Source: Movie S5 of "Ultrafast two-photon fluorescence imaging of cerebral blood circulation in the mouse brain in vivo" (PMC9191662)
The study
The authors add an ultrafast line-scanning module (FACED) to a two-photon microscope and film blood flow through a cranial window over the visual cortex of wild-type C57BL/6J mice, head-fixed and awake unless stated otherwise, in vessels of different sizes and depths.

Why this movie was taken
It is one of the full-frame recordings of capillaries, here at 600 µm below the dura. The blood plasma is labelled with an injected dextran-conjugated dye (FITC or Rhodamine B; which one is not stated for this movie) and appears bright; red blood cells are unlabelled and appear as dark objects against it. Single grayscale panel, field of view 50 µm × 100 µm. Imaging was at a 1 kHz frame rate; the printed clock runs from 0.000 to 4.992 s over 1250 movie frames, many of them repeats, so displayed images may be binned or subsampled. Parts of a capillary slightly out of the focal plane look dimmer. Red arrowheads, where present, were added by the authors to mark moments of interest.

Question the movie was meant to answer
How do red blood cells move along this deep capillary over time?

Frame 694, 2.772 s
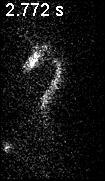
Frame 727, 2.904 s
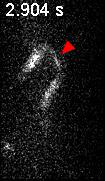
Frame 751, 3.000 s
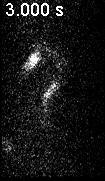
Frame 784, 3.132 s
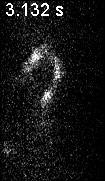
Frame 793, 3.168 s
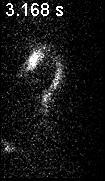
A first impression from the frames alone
The whole single-file column turns round: two red cells are carried back together, slow to rest and then leave forward. Seen: the cell nearing the bend halts at about 2.916-2.928 s. Its gap then retreats about 6, 12 and 16 µm down the limb by 2.940, 2.952 and 2.964 s. A second gap is drawn back from the arch to the upper limb at 2.952-2.988 s, loses speed and almost stops by 3.000 s, and is on the arch again by 3.024 s. Smooth slowing through zero and two cells retreating together are hard to explain by swapped identities or a cell stuck at the curve. Established: inertia is negligible in so small a vessel, so flow should follow pressure within about a millisecond. Inference: the tens of milliseconds of fading backflow are then the time course of the pressure change itself, for example elastic discharge of a neighbouring vessel or the passing of a plug elsewhere. The authors mark the reversal, so its existence is not new. The fading shape and the two-cell evidence are what deserve a second look.

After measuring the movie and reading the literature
Capillary flow briefly reverses; authors already plotted it
In one episode in one deep brain capillary the flow of blood cells runs backward for less than a tenth of a second, slows to a stop and moves forward again, which the authors already mark in the movie and plot as velocity against time in their supplement.

In a capillary that passes red cells one at a time, the row of cells works as a flow meter for the pressure difference between its ends. The first reader saw the whole row turn round near 2.93 s, fade to rest and move off again.

What does not hold well comes first. The claim that two cells go back together rests on little: two gaps could be compared in three steps and agreed in one. The second object is a dark stretch of 19-24 pixels against a usual 8, so it may be several crowded cells or one large cell. Measuring each half of the path freely fails on ordinary forward flow and settles nothing.

The reversal itself holds. Matching successive images gives about +13 pixels per 12 ms before, near zero at 2.92 s, then -12, -10, -9, -8, -6, -4, then +4, +6, +13. No shuffled copy out of 200 reached this score, and the event's profile fits both separate halves of the path better than at any other of 409 start times. The first two backward steps could be aliased if taken alone; the later ones not easily, and the authors' 1 kHz-derived curve is negative there. The tissue did not shift and the limb kept its width. The score is not specific across movies: slow forward flow in Movie S2 scored higher.

Reversal repeats in 1 of 3 opened movies. In Movie S4 streaks in the lower limb turn in parallel while the right branch keeps forward streaks in 2 of 3 episodes, so those two were local. For the present capillary this is inference, because no connected branch is in view.

The interpretation is partly supported. That flow follows pressure is established physics; elastic discharge or a plug elsewhere is untested. A long dark body as cause is weakened by an equally long one at 4.15 s that passes without reversal. The quick-start, slow-fade shape appears in my 12 ms images, but the authors' curve falls over about 50 ms, bottoms near 2.95 s and crosses zero at 3.00 s, closer to a V.

The source paper already contains the finding. The text says flow occasionally reversed, citing this movie; the legend marks reversal onsets; Fig. S1E-F prints kymograph and velocity, with this episode boxed. Main Fig. 3 shows other capillaries, all flowing forward. What is left unprinted, as far as I read, is the long dark body, a weak hint of joint retreat, and the cause. Filming the connected branches at 1 kHz would decide it.

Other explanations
1. Aliasing or swapped identities: for, the first two backward steps are ambiguous alone and my tracker makes errors (backward steps at 0.93 s, where the authors' curve is positive); against, small lags through zero, 0 of 200 shuffles, and the 1 kHz-derived trace. About 3%.
2. Brain motion or focus shift: no displacement or width change. About 2%; compression of vessels outside the view is not testable.
3. Large body (leukocyte or packed train) as cause: for, the arch is at its darkest at 2.976 s and the dark run is 19-24 px; against, an equally long run (23-26 px) at 4.15-4.16 s passes without reversal, so 1 of 2 such bodies goes with one, and the stretch appears after backflow began. About 15% as contributor.
4. Deep heartbeat trough: an 11 Hz fluctuation is present after 3.1 s, but backflow lasts about 80 ms, nearly a whole beat, and is rare. About 15% as contributor.
5. Elastic discharge of a neighbour or a plug elsewhere: compatible, untestable here.

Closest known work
Nearest, opened: PMC9191662 (Fig. S1). Same recording, event and velocity curve; left over are only the long dark body, the weakly supported joint retreat and the cause.
Opened by keyword only, no matching passage: PMC6750893 (red cells shape flow at capillary junctions, related mechanism), PMC12340613 (capillary stalls and oxygen; no reversal in the passage shown) and PMC10495839 (capillary stalls).
Not opened, abstract opening seen: PMC11480766 (cells lingering at microfluidic junctions).
From memory only: brief stops and reversals in cortical capillaries are long known from two-photon line scans; I found no open paper to test that.

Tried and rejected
Single-frame gap peaks alone: noisy; joint retreat holds in 1 of 3 steps. Free lag in each half: fails its positive control (73 of 116 forward steps agree in sign, 40 of 116 within 4 px). Six-episode shape comparison: other episodes too fast at 12 ms; the tracker used shows backward steps in 5 of 6 (2, 5, 2, 9, 0 and 7 steps), misses the 2.08 s one that is negative in Fig. S1F, and gives backward steps at 0.93 s, where Fig. S1F is positive, and one at 3.65 s. Ramp score as a cross-movie control: in S2 it reached 0.75, above the event, on slow forward flow with large gaps; in S6 aliasing defeats it, so it is not specific by itself. Reopening Movie S5 at full rate: refused.

